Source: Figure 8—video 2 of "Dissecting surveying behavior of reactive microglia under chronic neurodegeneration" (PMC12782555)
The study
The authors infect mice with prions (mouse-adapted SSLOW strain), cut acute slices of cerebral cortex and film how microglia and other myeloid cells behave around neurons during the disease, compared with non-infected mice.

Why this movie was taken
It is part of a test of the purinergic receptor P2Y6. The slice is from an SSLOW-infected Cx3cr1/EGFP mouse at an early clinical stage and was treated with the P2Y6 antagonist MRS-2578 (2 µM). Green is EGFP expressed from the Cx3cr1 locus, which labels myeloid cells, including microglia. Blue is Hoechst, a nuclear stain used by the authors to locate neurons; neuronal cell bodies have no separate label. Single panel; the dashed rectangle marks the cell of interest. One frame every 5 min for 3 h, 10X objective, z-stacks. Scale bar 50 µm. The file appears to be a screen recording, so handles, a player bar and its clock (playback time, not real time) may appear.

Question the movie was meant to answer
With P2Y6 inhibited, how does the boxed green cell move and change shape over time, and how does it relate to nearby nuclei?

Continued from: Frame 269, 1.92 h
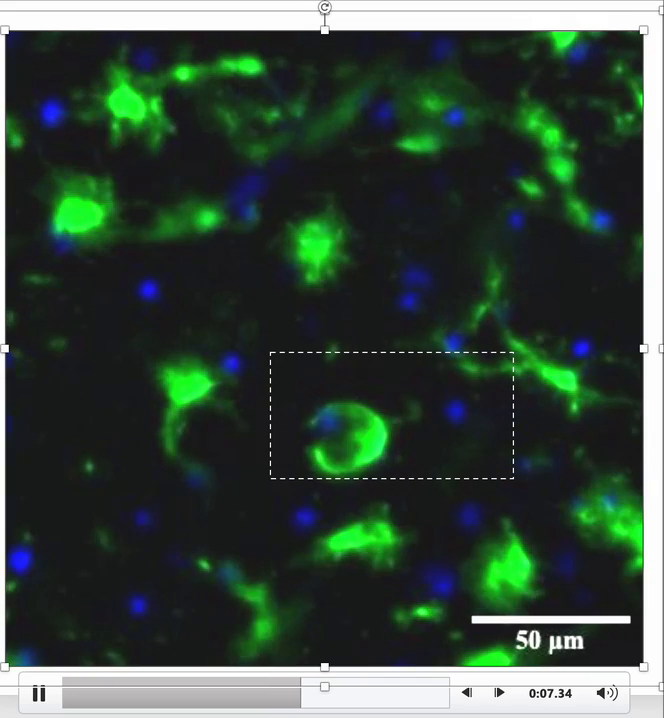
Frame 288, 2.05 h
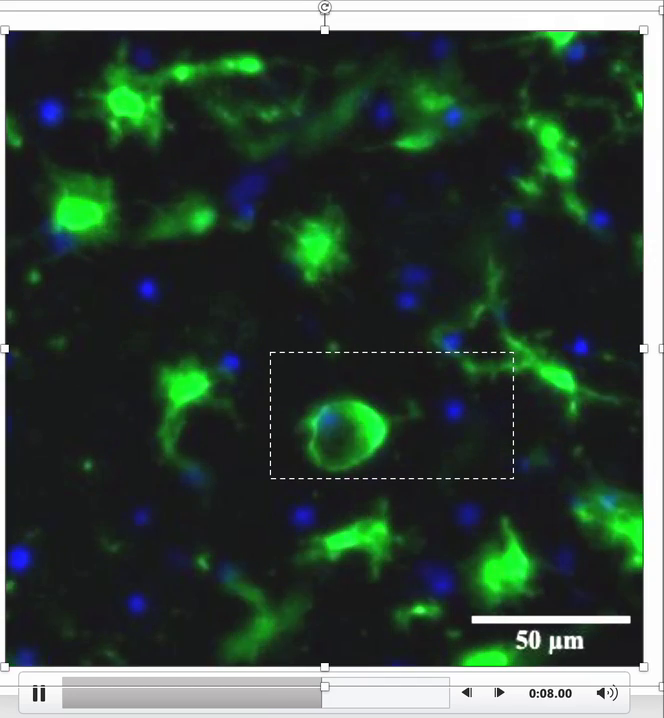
The boxed Cx3cr1-EGFP cell loosens its cup around the second nucleus and then closes it again, so the gap I left open was remodelling rather than release. Over two imaging steps, 10 min of slice time, it first loses the hooked lower arm, leaving an open wedge with two short arms, while its back edge shifts about 3 µm toward the first nucleus and a faint veil appears above. In the second, the back edge returns, the veil disappears and a thin, continuous rim encloses the nucleus and a dark, neuron-sized space.

The cell probably retracts one contact and then drives an actin-rich sheet back around the same surface, supplied by cytoplasm kept in the anchored soma, though a depth shift could hide part of the rim. The nucleus stays put, so engulfment is still not shown. MRS-2578 does not prevent rapid re-wrapping.

The neighbour below briefly extends and withdraws a slender process, while the lower-left cell spreads a broad veil.

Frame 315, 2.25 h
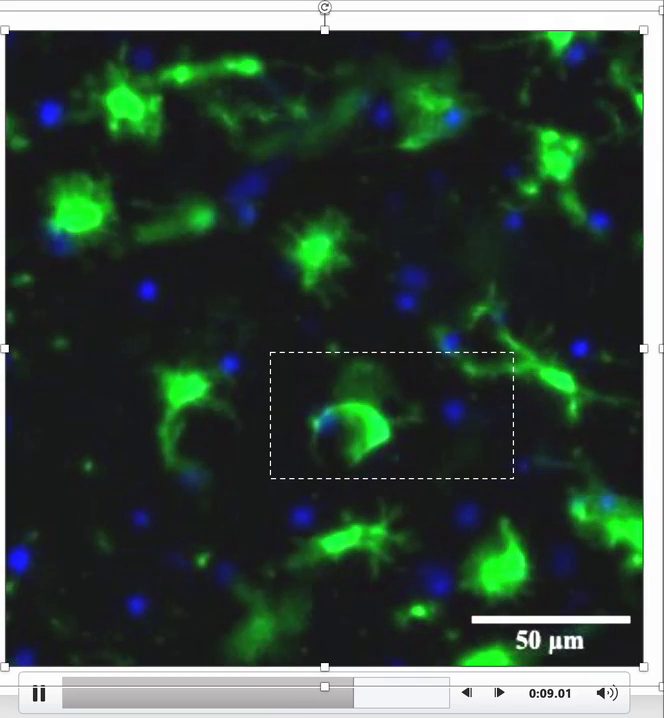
The boxed Cx3cr1-EGFP cell opens its cup around the second nucleus again and redirects membrane to a new side while its soma stays anchored. Over three imaging steps, 15 min of slice time, the lower rim goes first, while a faint veil lifts off just beyond the second nucleus. Then that veil is gone, the soma sharpens into a wedge and another faint veil appears above it. In the last step this veil spreads to about 12 µm, while an arm over the nucleus persists, ending in a bright spot.

A veil also appeared there during the previous opening, so membrane and actin freed from the rim probably feed a new protrusion, as if both compete for one pool. The probing moves around the outside of the cup and points toward neither tracked nucleus, so it may be undirected. The nucleus stays put, arguing against engulfment; whether this is release or another cycle of remodelling is open.

The neighbour below replaces its blunt fork with several fine spikes, the cell right of the box withdraws a long thin process, and the upper-right cell gathers its lobes into a compact body. Local surveying therefore continues with MRS-2578 present.

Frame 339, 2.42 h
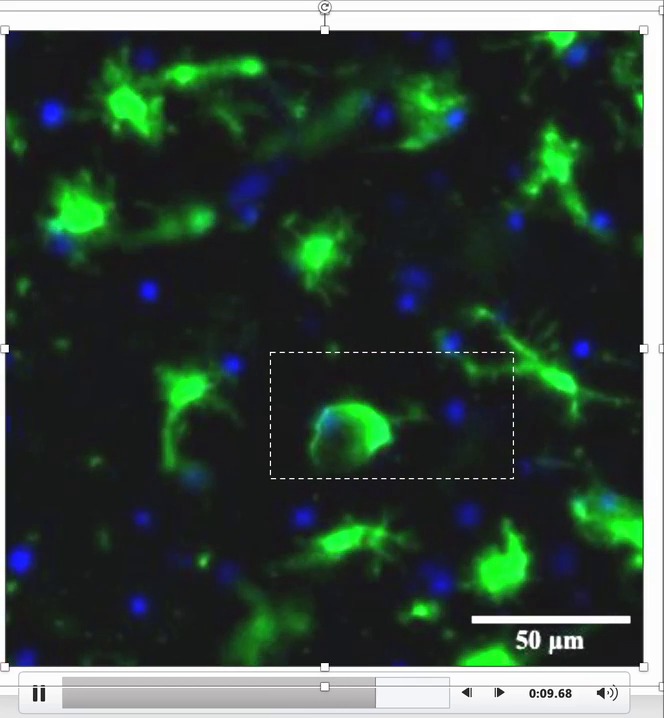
The boxed Cx3cr1-EGFP cell gives up its side probing and closes its cup around the second nucleus again, so the opening I left unresolved was another cycle of remodelling, not release. Over two imaging steps, 10 min of slice time, the upper veil first narrows to a stalk while a dim sheet reaches about 12 µm toward the first nucleus, stopping just short of it. The soma is drawn into a wedge pointing the same way. In the second step the stalk is lost, the sheet shrinks to a faint remnant, and the wedge rounds back into a crescent with a rim about 25 µm across.

Probing again coincides with an open cup and retraction with closure, strengthening the shared-pool idea. Adhesion to the presumed neuron probably outlasts each excursion. The nucleus stays put, and engulfment is still not shown.

The upper-right neighbour re-extends its lobes into slender arms, and the left neighbour's curled tail straightens, so remodelling around stationary somata continues with MRS-2578 present.

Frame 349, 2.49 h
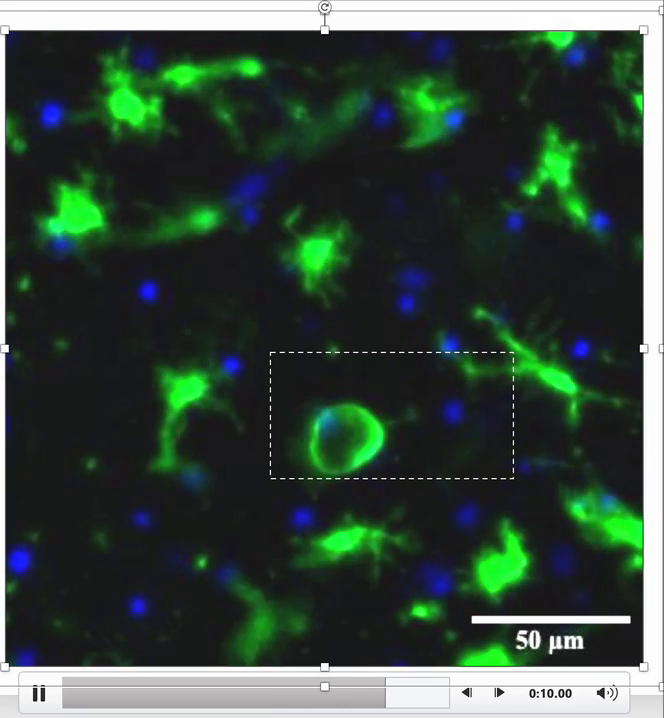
The boxed Cx3cr1-EGFP cell now stretches its body into a complete ring around the second nucleus and the presumed neuron, its most even wrap so far. In one imaging step, 5 min of slice time, the bulky crescent thins to a wall only a few micrometres thick at its widest, its back edge moves about 2-3 µm inward, and the previously faint far and lower rim brightens into a closed outline about 23 µm across. A faint veil also spreads about 5 µm outside the far and lower rim.

Cytoplasm probably flows from the soma into the arms as actin spreads them over an adhesive surface. The veil outside a closed ring weakens my idea that probing and wrapping compete for one pool of membrane. Faint, curved streaks of EGFP inside suggest thin folds above or below the neuron, but closure in depth is unproven; in fixed prion-infected cortex, fewer than 1% of neurons were found fully encircled (PMC11601909). The nucleus stays put near the rim and the space does not collapse, so this is still not ingestion. MRS-2578 does not prevent a closed outline.

The dim neighbour near the lower edge sharpens a process toward an adjacent nucleus, and the left neighbour's process widens at its tip into a small foot.

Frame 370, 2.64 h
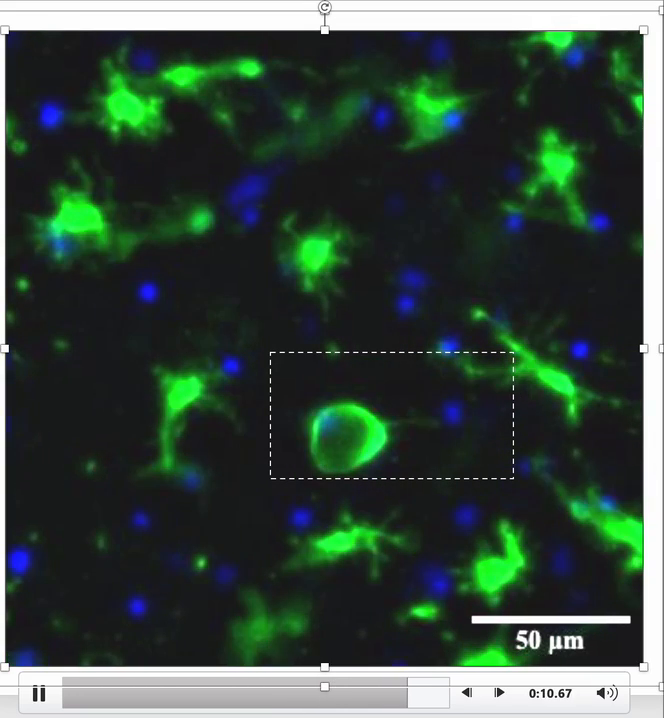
The boxed Cx3cr1-EGFP cell keeps the second nucleus and presumed neuron encircled while sending a fine process back toward the first. Over two imaging steps, 10 min of slice time, the ring stays closed in outline and about the same size. In the first step, the faint veil outside the lower rim persists and the EGFP inside the ring brightens by about half. In the second, the veil disappears, the lower rim dims, the soma side thickens into a slight point, and a thread about 15 µm long reaches almost to the first nucleus.

The brighter interior suggests that more membrane now covers the neuron above or below, though out-of-focus light from the thicker wall could contribute. Some cytoplasm has probably flowed back from the arms into the soma, while actin drives a slender probe that needs little membrane. Probing again occurs without opening the cup. The second nucleus stays put and the enclosed space does not collapse, so ingestion is still not shown.

The dim neighbour near the lower edge withdraws its process from the adjacent nucleus, while the right-edge cell extends a thin one. With MRS-2578 present, sustained wrapping and surveying continue together.

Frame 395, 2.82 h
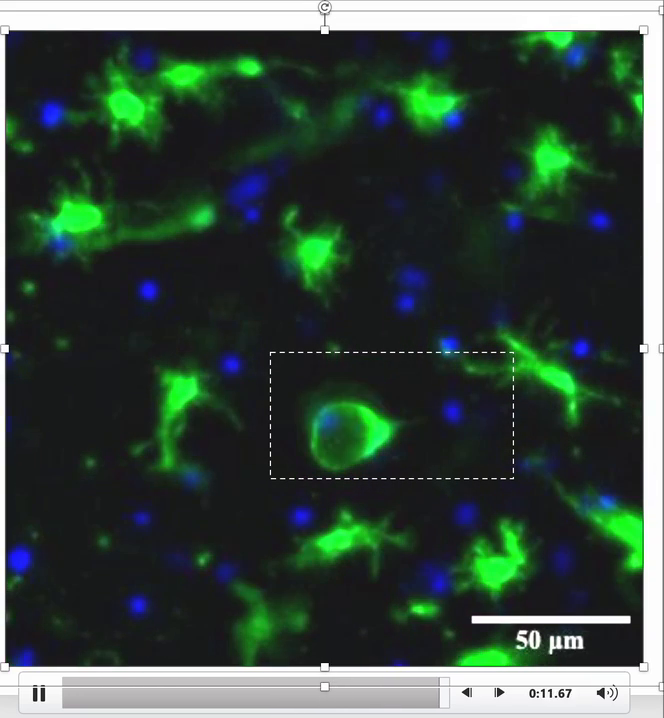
The boxed Cx3cr1-EGFP cell holds its ring around the second nucleus while shifting cytoplasm back and forth within it and withdrawing its probe from the first. Over three imaging steps, 15 min of slice time, the soma side first swells into a wedge as the lower rim dims, then thins as the rim brightens, then swells again. The probe still reaches the first nucleus in the first step, then fades and shortens to a stub. A faint veil returns outside the lower rim in the second step, then appears above the ring in the third.

Adhesion probably keeps the contact while actomyosin redistributes cytoplasm, though depth shifts could contribute. Because the veils form without the cup opening, they further weaken my shared-pool idea. This closed outline, now about 25 min old, is the longest wrap so far under MRS-2578; the nucleus stays put and the enclosed space persists, so engulfment is still not shown.

The central spiky neighbour shortens and then regrows a club-tipped process, while the upper-right cell retracts its arms from two nuclei.

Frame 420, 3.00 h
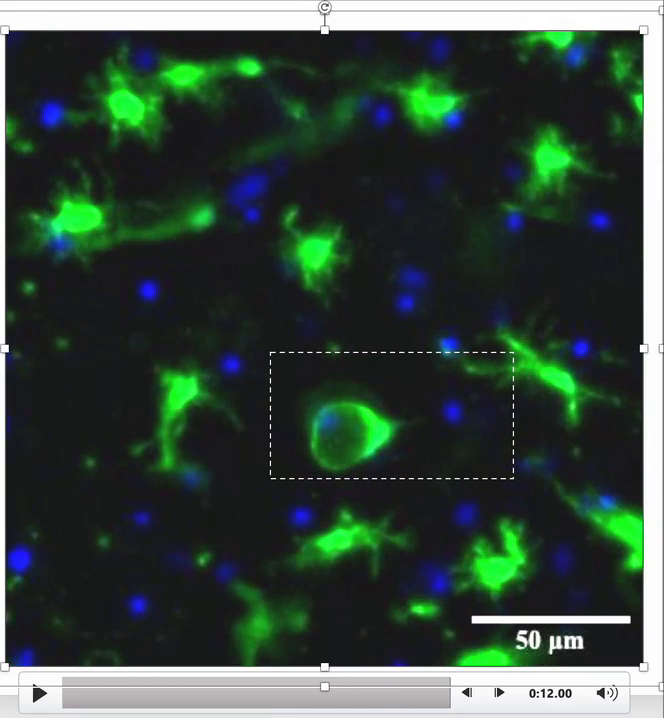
The boxed Cx3cr1-EGFP cell ends the recording still wrapped around the second nucleus and the presumed neuron, but no further slice time has passed. The player has stopped at its end, and even the finest branches and faint veils of every cell are identical, so a held last image explains this stillness better than any pause in surveying.

The final wrap's duration of about 25 min is therefore a minimum, and whether it would have led to release, another visit to the first nucleus or engulfment is unknown. Over the whole movie, the cell shuttled between two nuclei and repeatedly wrapped and reopened, while both nuclei stayed in place. With MRS-2578 present, migration, wrapping and release all remain possible. Whether P2Y6 alters their frequency or duration needs untreated cells for comparison, and the partner's neuronal identity and full closure in depth remain unproven.

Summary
Reactive Cx3cr1-EGFP cells in this prion-infected cortex combine process surveying, crawling and wrapping, probably through switches between actin-driven spreading, adhesion and myosin-driven retraction. Label times are approximate because of held images. On the player's scale of 12 s for 3 h, 0.77 h is about 0.5 h of slice time and 1.41 h about 1.25 h.

The boxed cell begins beside the first nucleus with a process below the second. It crawls to the second and bends around it (0.55-0.77 h), then returns (0.98 h) and briefly wraps the first (1.28-1.41 h). Meanwhile the neighbour below reaches the vacated second nucleus and withdraws (1.20-1.28 h). A veil precedes the boxed cell's 13 µm jump back to the second (1.56 h), where it forms a ring (1.75 h). Its soma then stays there while the cup opens and closes repeatedly (1.92-2.42 h). A ring outline forms again (2.49 h) and persists to the end, at least 25 min. The two nuclei stay 40-42 µm apart throughout. Most neighbours followed keep their somata within about 4 µm, but the central one travels about 20 µm into its own veil and the upper-right cell shifts its bulk by roughly 25 µm.

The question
The movie partly answers the question. With MRS-2578 present, the boxed cell shuttles between two nuclei, alternating polarized crawling shapes with crescents, cups and rings. The frames at 0.00, 0.77, 1.41 and 2.25 h show its starting shape, first wrap at the second nucleus, redirection from the first, and an open cup after its return; the 3.00 h frame shows the final closed outline.

Wrapping is reversible, and ingestion is not seen. In other work, MRS-2578 blocks microglial phagocytosis of neurons, and UDP acting on P2Y6 promotes the phagocytic cup (PMC4336556), so wrapping here is probably a different act, or the block is incomplete. In an untreated early-clinical slice of the same study (Figure 5, video 3), cells form the same crescents and rings and open them again, so these shapes are not created by the drug. The authors describe reduced mobility in the companion MRS-2578 movie; one boxed, mobile cell can neither confirm nor refute that, and the movie cannot show changed speed, contact duration or release. Neuronal identity and closure in depth are also unproven.

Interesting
1. The boxed cell revisits the second nucleus after wrapping the first (0.77, 1.41, 1.56 h). A persistent local cue or a remembered contact could guide it. The revisit is clear; target selection is uncertain. Track many cells against randomized paths, and block other cues such as P2Y12 signalling.

2. The second nucleus sits at the edge of an enclosed space, inside a ring about 25 µm in outer width (3.00 h). EGFP within it rises by about half after 2.49 h, as if membrane spreads over its face. The space could be a neuronal body with an off-centre nucleus, or a large vacuole beside another cell's nucleus. I favour a neuron with moderate confidence: in fixed prion-infected cortex microglia mostly encircle viable neurons partially, and fully in under 1% (PMC11601909). Neuronal and membrane labels at high resolution, followed by electron microscopy, would decide.

3. Several neighbours lose broad veils and become spiky: the central neighbour is veiled at 0.77 h, fringed by 1.41 h and still spiky at 3.00 h. Across the field, dimly fluorescent area falls from about 21% to 15% while bright area rises. This could reflect recovery from slicing, gradual drug entry or a disease state; Hoechst signal also more than doubles, so slow dye loading or a focus change may contribute. The other MRS-2578 movie shows no such trend, which argues against a simple drug effect. Score shapes blind in vehicle-treated, washout and non-infected slices.

